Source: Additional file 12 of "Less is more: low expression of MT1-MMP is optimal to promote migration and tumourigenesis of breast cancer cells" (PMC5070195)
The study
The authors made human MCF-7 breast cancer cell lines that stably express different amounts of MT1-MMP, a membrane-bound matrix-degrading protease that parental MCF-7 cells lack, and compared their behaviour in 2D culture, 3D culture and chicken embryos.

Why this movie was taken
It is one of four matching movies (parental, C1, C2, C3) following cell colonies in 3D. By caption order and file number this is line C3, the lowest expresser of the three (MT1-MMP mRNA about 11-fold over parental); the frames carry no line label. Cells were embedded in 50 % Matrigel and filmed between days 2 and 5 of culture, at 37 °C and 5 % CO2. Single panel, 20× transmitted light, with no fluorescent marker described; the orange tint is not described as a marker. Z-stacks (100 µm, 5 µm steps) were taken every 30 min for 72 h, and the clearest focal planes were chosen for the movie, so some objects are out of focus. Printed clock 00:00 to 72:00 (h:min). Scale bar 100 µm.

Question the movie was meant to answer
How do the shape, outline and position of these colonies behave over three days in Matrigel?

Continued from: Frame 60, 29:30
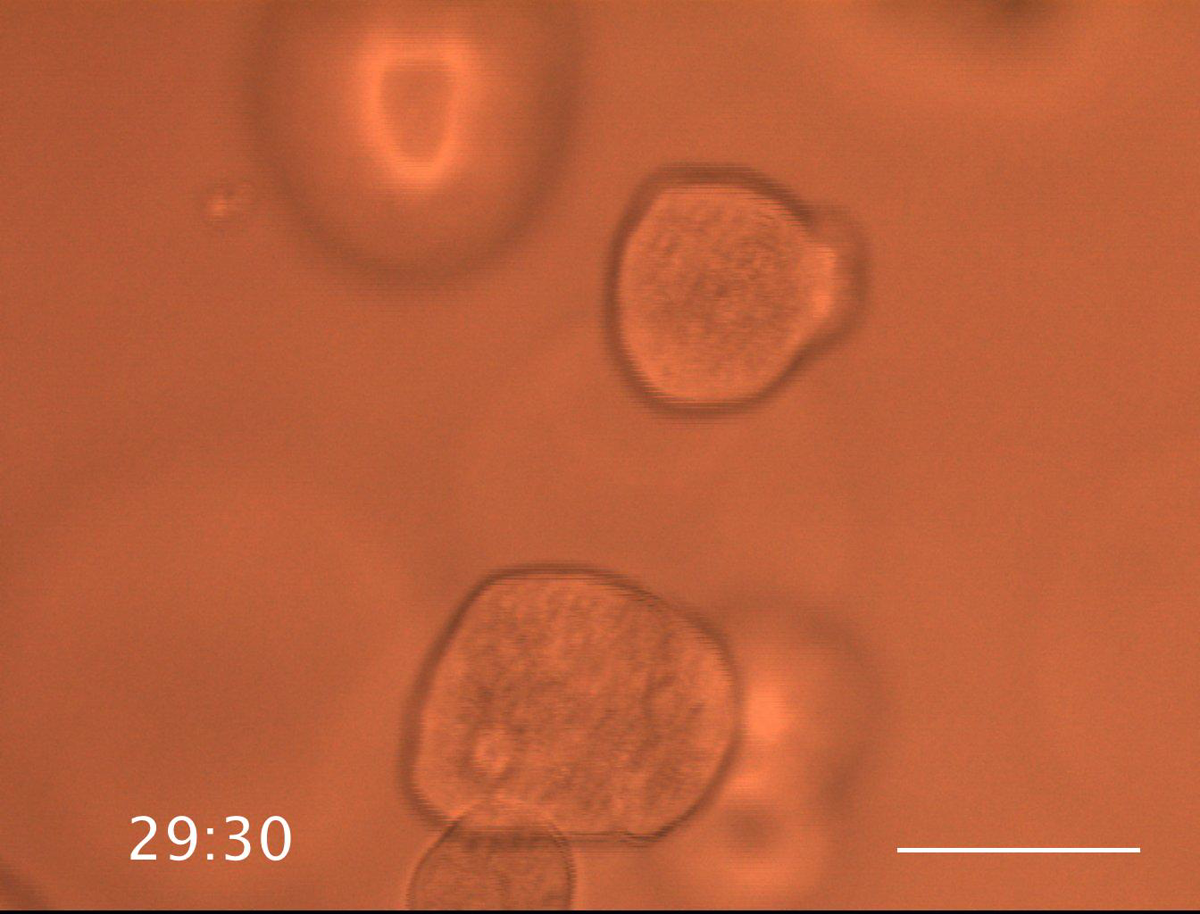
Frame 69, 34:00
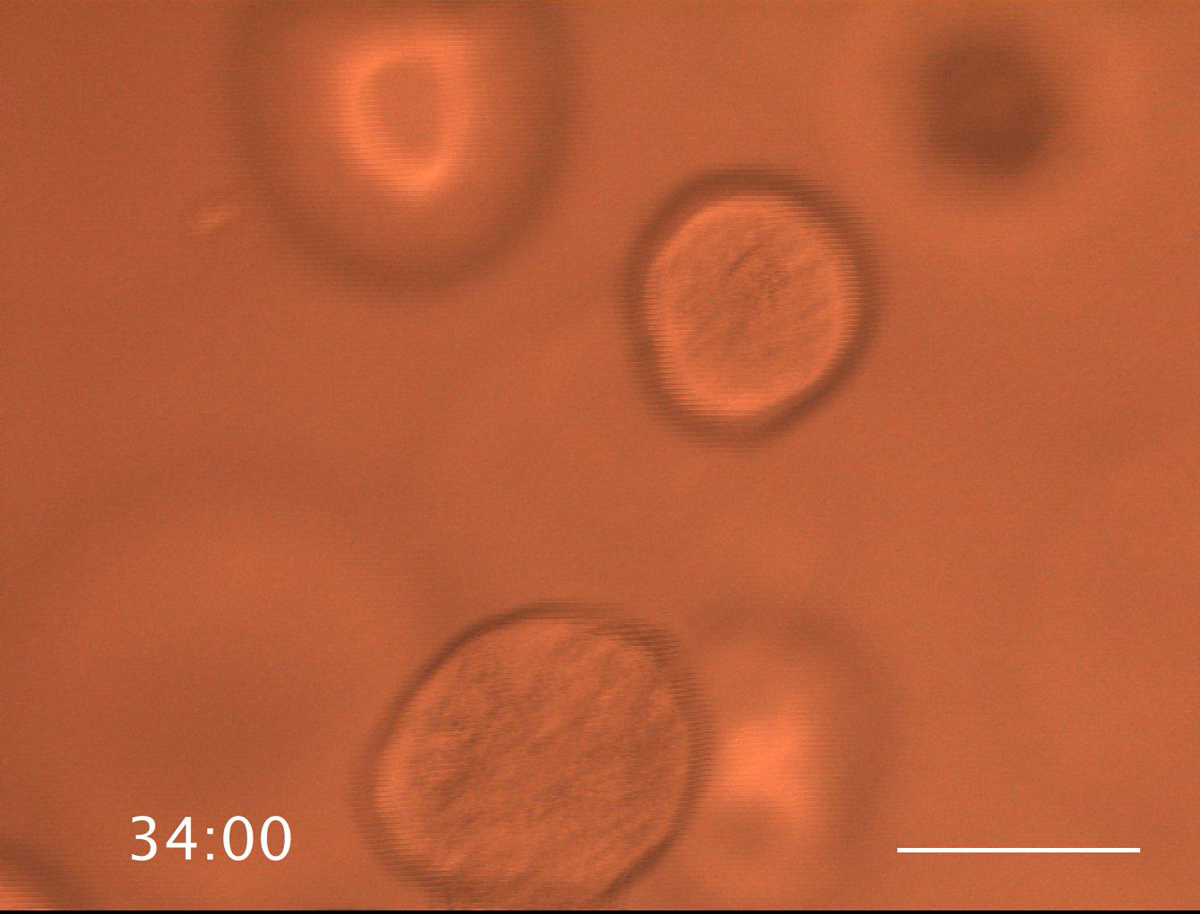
The upper colony takes its bulge back into the body, but it also shifts about 12 µm beyond drift in the bulge's direction. The rounded lobe broadens by 31:00, tapers to a blunt point at 32:00 and is gone by 34:00, with both the front and rear borders displaced. "Reversible probing" therefore undersold it: the bulge may have led a short collective step, with cells gripping the gel in front while actomyosin pulled in the rear, though gel deformation could also contribute. No cell separates.

The fused mass stays one body and smooths from an angular shape into an oval, as expected if cortical tension keeps relaxing it. A small shoulder bump at 32:30 to 33:00 subsides. By 33:00 the bright inclusion sits differently within the mass, hinting at rotation or internal rearrangement.

The lower neighbour reverses, retreating roughly 25 µm, and the fused mass follows by 15 to 20 µm. Adhesion or shared gel could couple them; fusion remains unproven.

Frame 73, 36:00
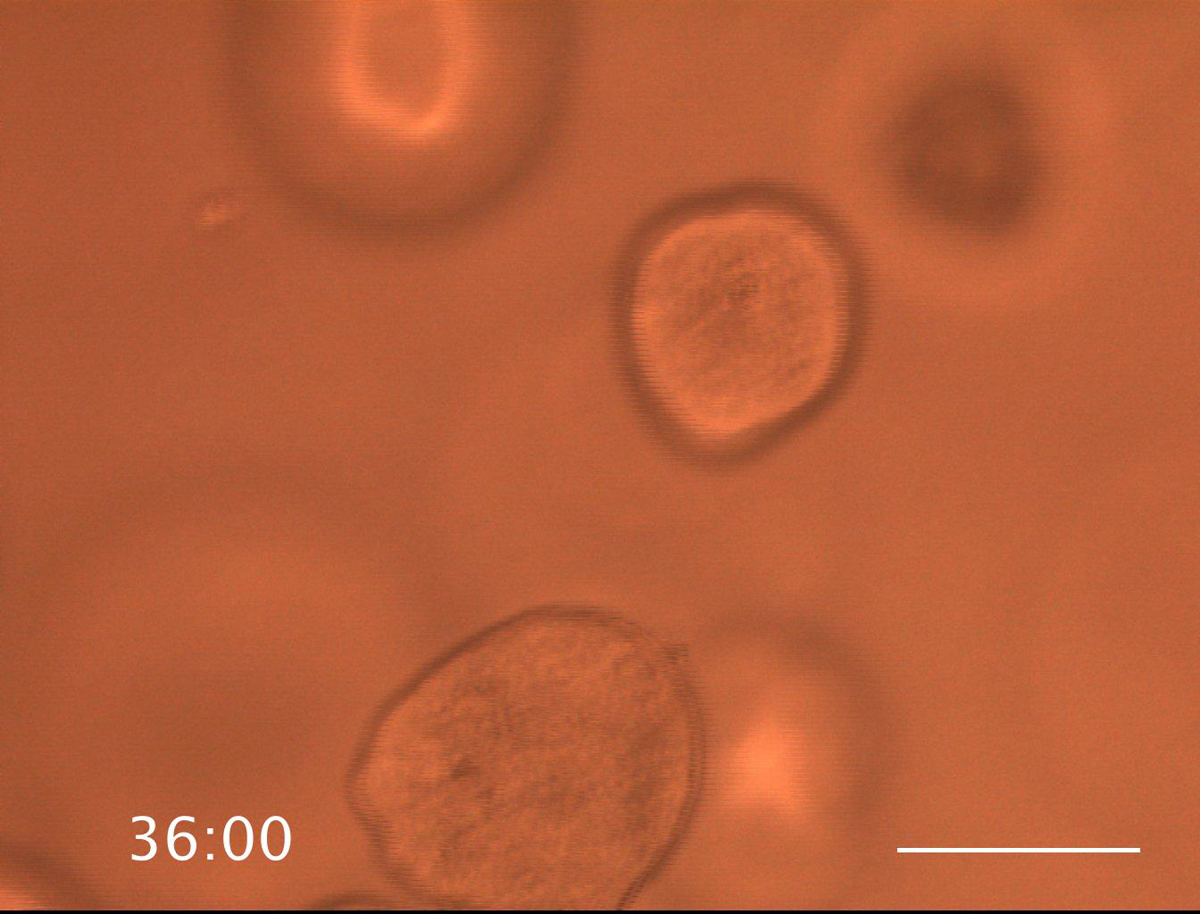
The colonies keep moving as closed units, and two neighbours now travel in opposite directions. The large blurred colony moves steadily outward by about 20 µm and partly leaves the field, while the dark colony on the other side approaches the upper sharp colony by roughly the same distance. Nearby debris and the blurred colony beside the fused mass hardly move. Stage drift or uniform gel flow cannot explain that, so each colony is probably generating its own integrin-based traction, though local gel strain could add to it.

The upper sharp colony tapers into a blunt pole facing the fused mass. That front advances first, and the opposite border follows only by 36:00, for a net shift of 5 to 10 µm. This gives modest support to the earlier idea of a collective step, with the rear pulled in by contraction.

The fused mass stops relaxing: one end extends about 8 µm into a blunt corner, so cell activity is again overcoming cortical tension. No strand or single cell leaves it. The lower neighbour can no longer be told apart from the mass, either cropped or joined to it. A different colony's outline shows beneath the blunt corner, too cropped to judge contact.

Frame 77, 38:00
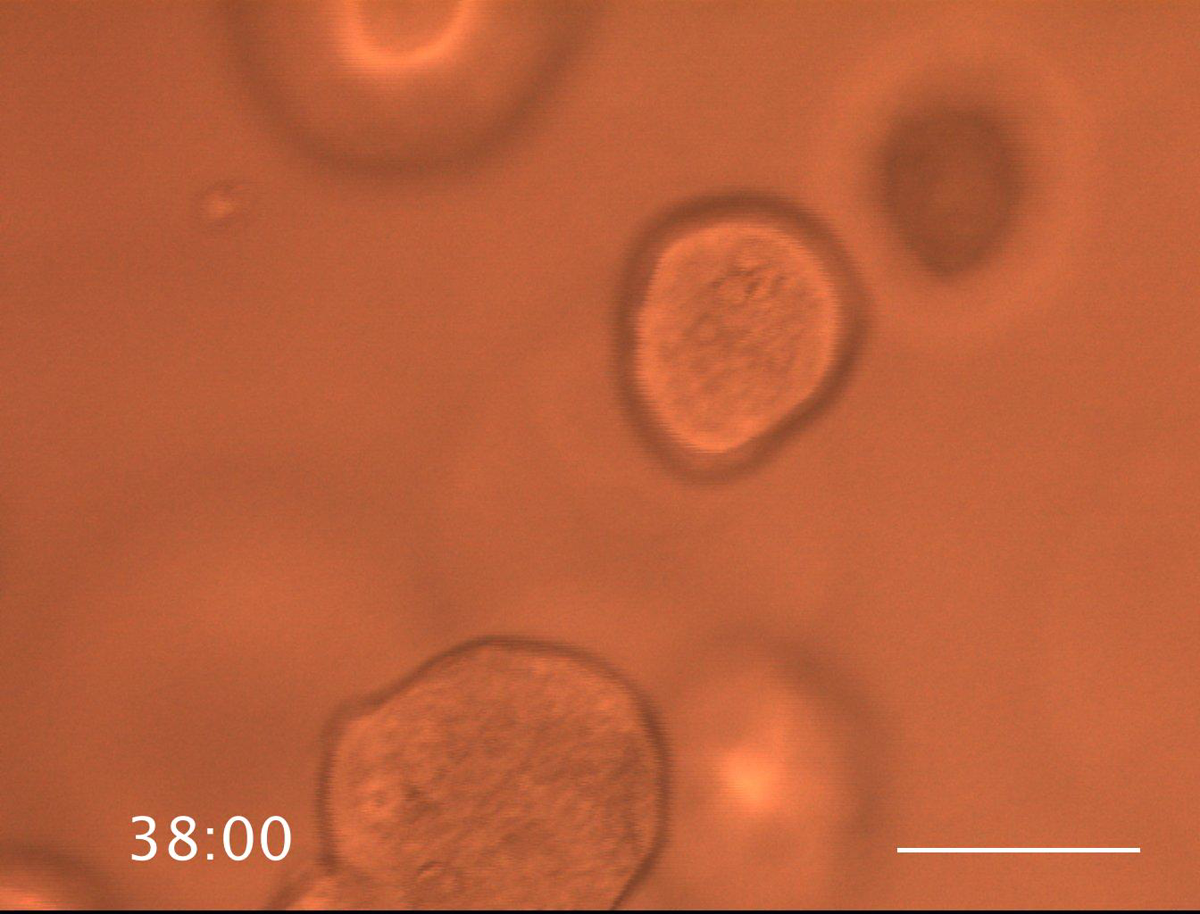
The fused mass takes a collective step, making the blunt corner seen at 36:00 look like a leading front. That pole extends first, by roughly 8 µm within 30 minutes, then broadens into a rounded shoulder. The opposite border stays nearly in place until 37:30, then draws in by about 14 µm by 38:00. Integrin grip at the front followed by actomyosin contraction at the rear would fit this order, although release of strained gel could also produce the late jump.

The mass also descends about 12 µm, narrowing its gap with the colony beneath. A notch now marks their apparent contact, but cropping leaves fusion unproven. The blurred neighbour follows less far, so it is at most loosely coupled.

The upper colony moves about 10 µm relative to debris, still toward the fused mass, and the dark colony travels the same way by roughly 18 µm. The large blurred colony leaves in the opposite direction. All visible movement remains collective, with no strands or escaping cells.

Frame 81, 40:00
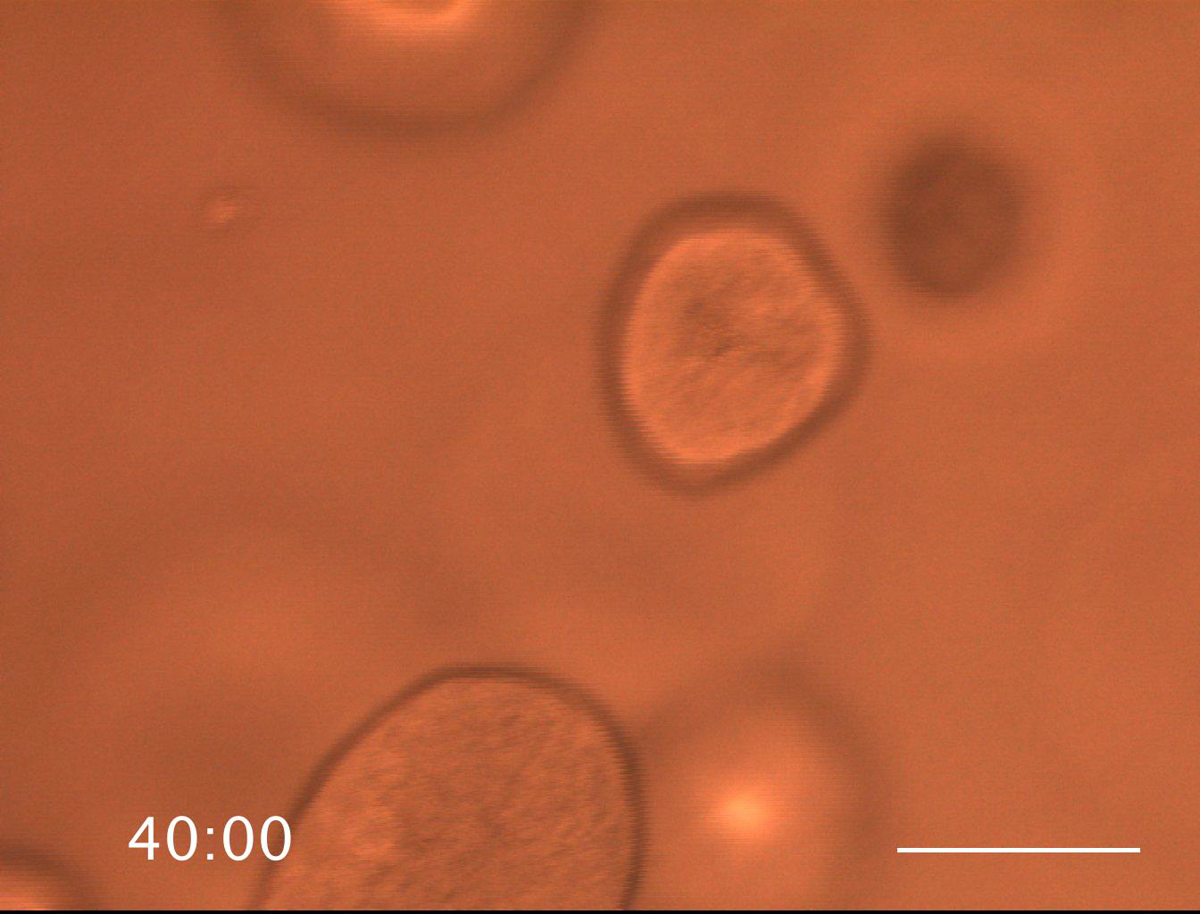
The fused mass and the colony beneath it appear to be coalescing, a further joining event after those that built the mass by 29:30. The notch between them is shallow by 38:30 and gone by 39:00, replaced by a smooth flank with no visible internal boundary; the mass's shoulder is absorbed at the same time. Spreading E-cadherin contacts, with cortical tension flattening the joint, would explain this, but most of the partner is out of view. The mass also moves roughly 8 µm toward the partner and 10 µm sideways beyond drift, so the step I described at 38:00 may partly have been the start of this merger.

The blurred neighbour now keeps pace along the mass's descent, so "at most loosely coupled" was too firm; adhesion or shared gel could link them.

The upper colony mainly broadens, by about 9 µm, partly through defocus, instead of taking another clear step. The dark colony advances about 8 µm beyond drift and rounds up, while the large blurred colony keeps leaving in the opposite direction.

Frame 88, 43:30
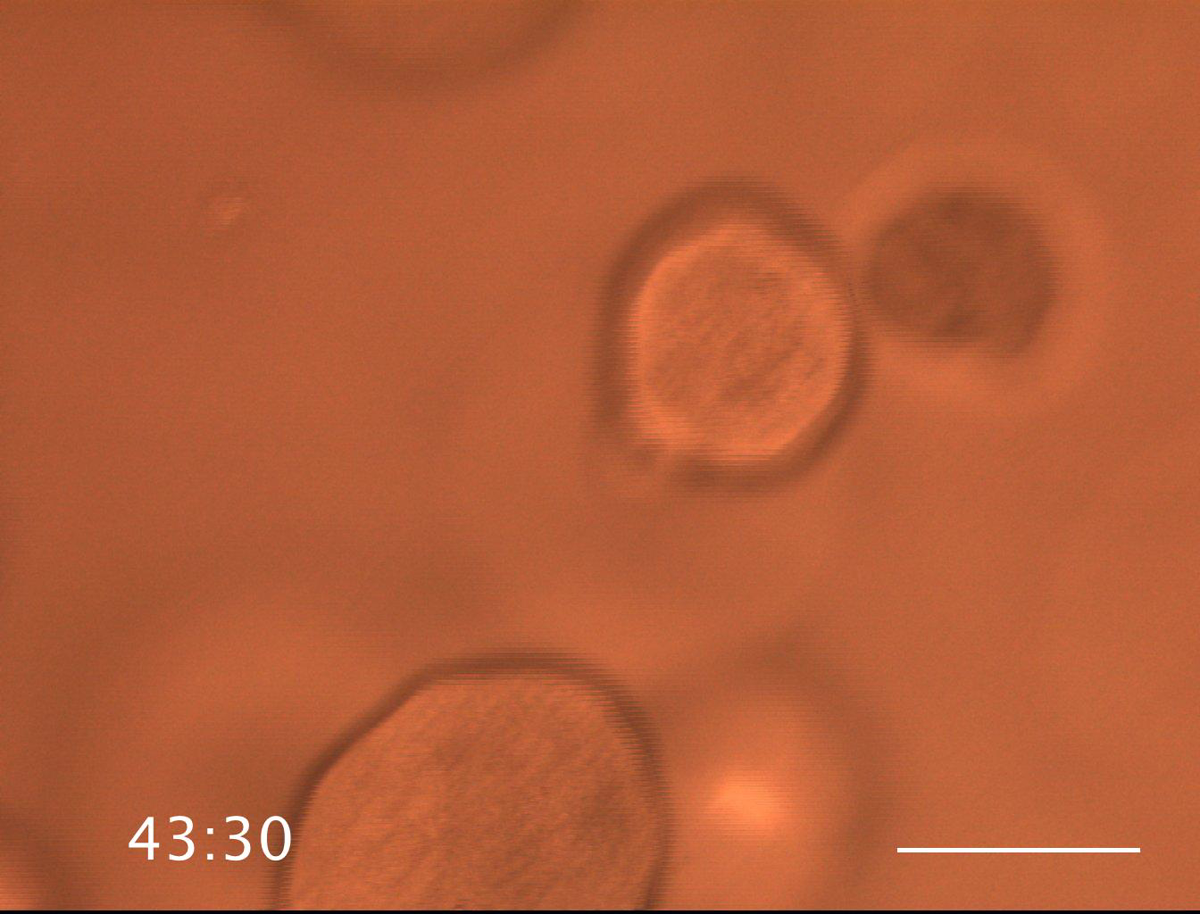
The dark colony closes on the upper sharp colony, perhaps preparing another merger. It travels about 20 µm while debris moves only about 2 µm, then broadens from roughly 57 to 80 µm, mostly after 41:00, and its near border reaches the upper colony's rim by 43:00 to 43:30. Integrin traction followed by spreading or cell rearrangement could explain this, although its changing focus contributes to the apparent widening. Both borders remain visible, so adhesion or fusion is unproven.

The upper colony hardly moves, but its pole facing the fused mass sharpens into a corner at 42:30. By 43:30 the bright body has rounded, leaving a faint, roughly cell-sized bulge outside it. This could be a bleb or a protruding cell just out of focus; no detached cell is evident.

The fused mass stays one body, supporting its merger with the colony beneath, and shifts about 8 µm beyond drift toward its blurred neighbour. That neighbour barely moves, so coupling between them remains inconsistent. A flattened flank shows the mass is still reshaping.

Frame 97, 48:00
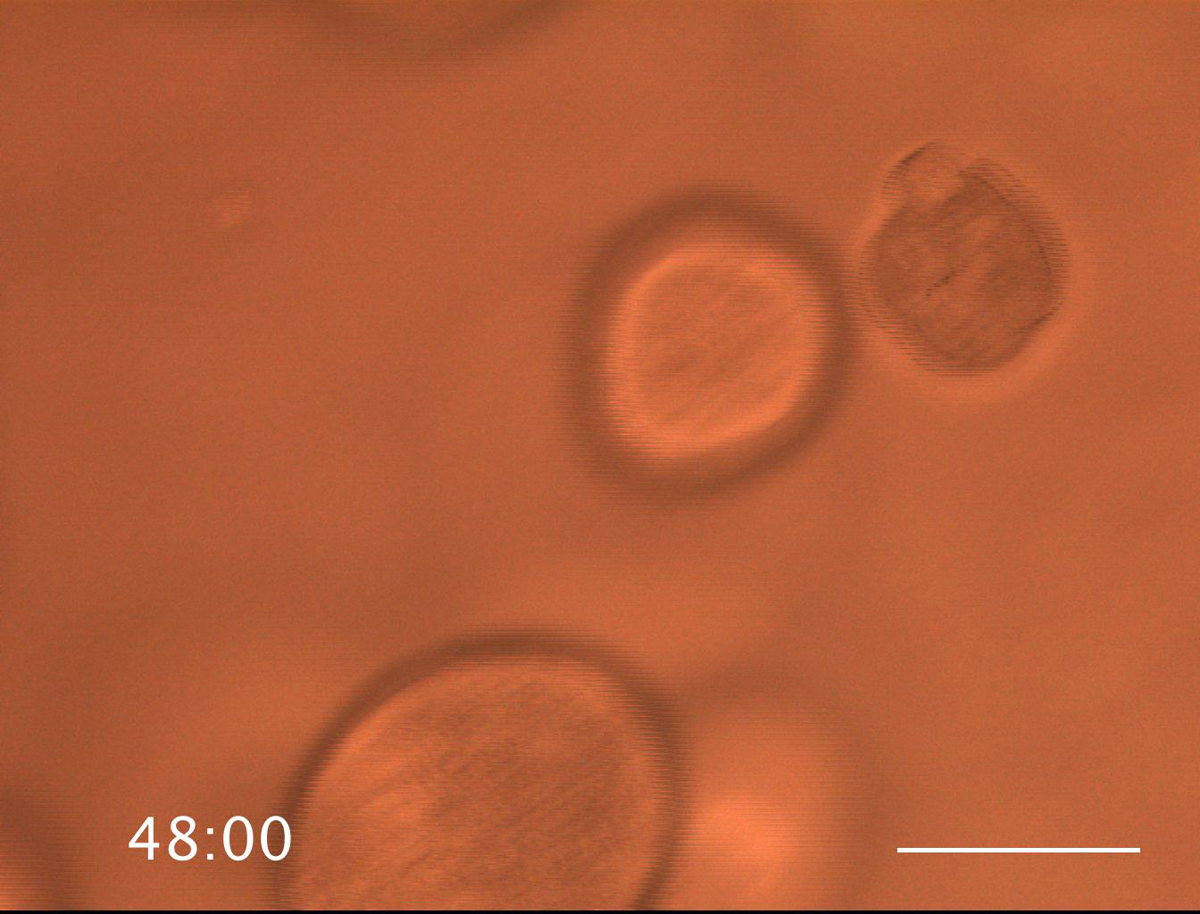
The approach between the dark colony and the upper sharp colony stalls, so the merger I suggested at 43:30 has not happened. A narrow gap now separates their borders, mainly because the upper colony moves about 10 µm away, toward the fused mass, while debris stays put. Its faint bulge becomes a pointed corner at 44:00, broadens by 45:00 and is absorbed by 46:00. The body's displacement in the bulge's direction again fits a collective step, with front adhesion and rear actomyosin contraction, and argues against a cell escaping.

The dark colony stays about 80 µm wide as it sharpens, so its earlier broadening was not just blur. Between 47:00 and 48:00 a pale, rounded lobe roughly 25–30 µm across appears on its border; a bulging cell, large bleb or dying cell could each explain it.

The fused mass loses its flattened flank by 46:00 and rounds into a smooth dome, probably as cortical tension relaxes it. Its upper border advances about 6 µm, partly exaggerated by defocus, without strands.

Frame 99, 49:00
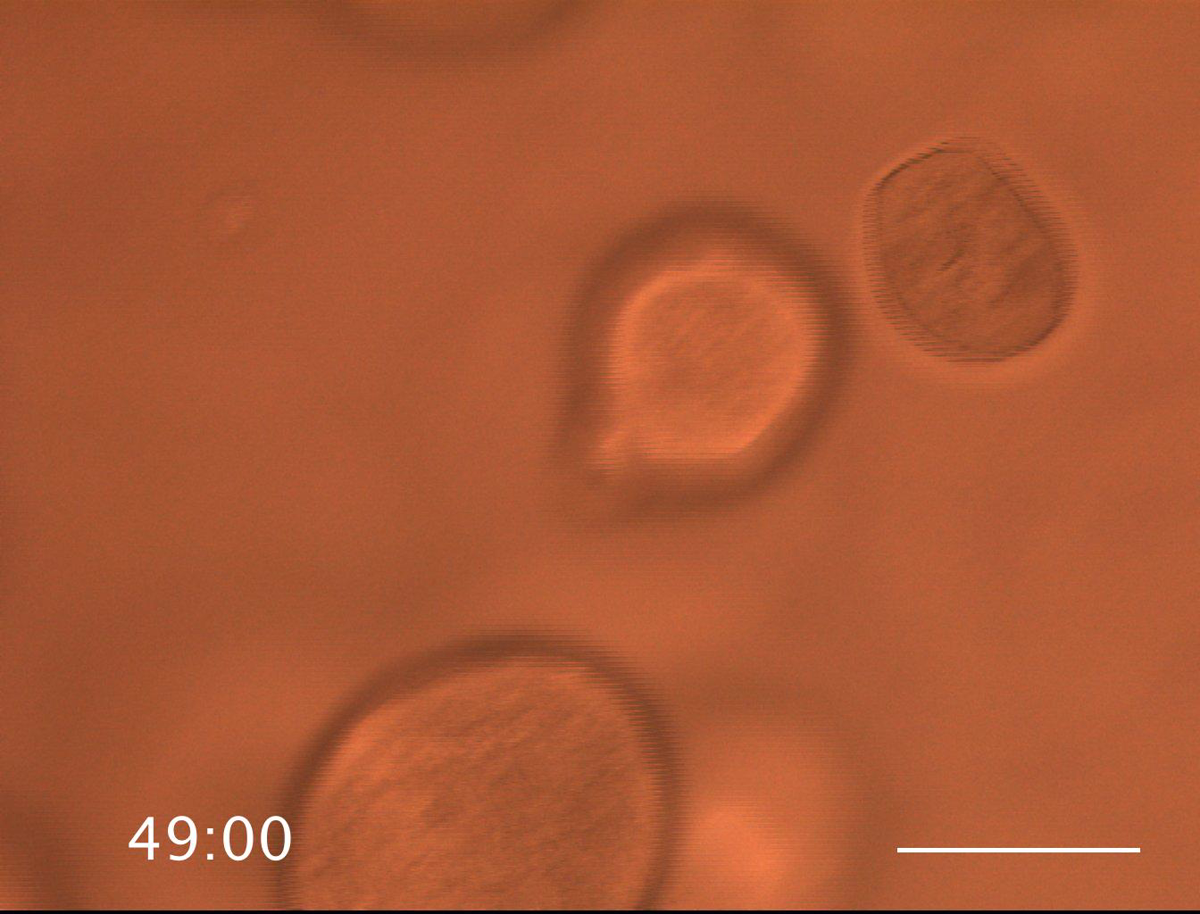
The dark colony takes back the pale lobe seen at 48:00, so that was a brief surface bulge rather than a cell leaving. By 48:30 two rounded lobes sit side by side on that pole, with a notch below them. By 49:00 both are gone and the border is a smooth, slightly angular oval. Forming and vanishing within an hour or so fits large blebs, or cells bulging and being pulled back by cortical actomyosin while junctions hold. It makes the dying cell I listed less likely, although a different focal plane could hide a remnant.

The upper sharp colony pushes out again at the pole facing the fused mass. A faint bulge at 48:30 becomes a narrow nub roughly 10–15 µm across by 49:00, while the opposite border draws in by about 5 µm beyond drift. Repeated use of this pole suggests persistent polarity, perhaps guided by strained gel, but a full step is not yet shown. The gap between these two colonies persists, and the fused mass barely changes.

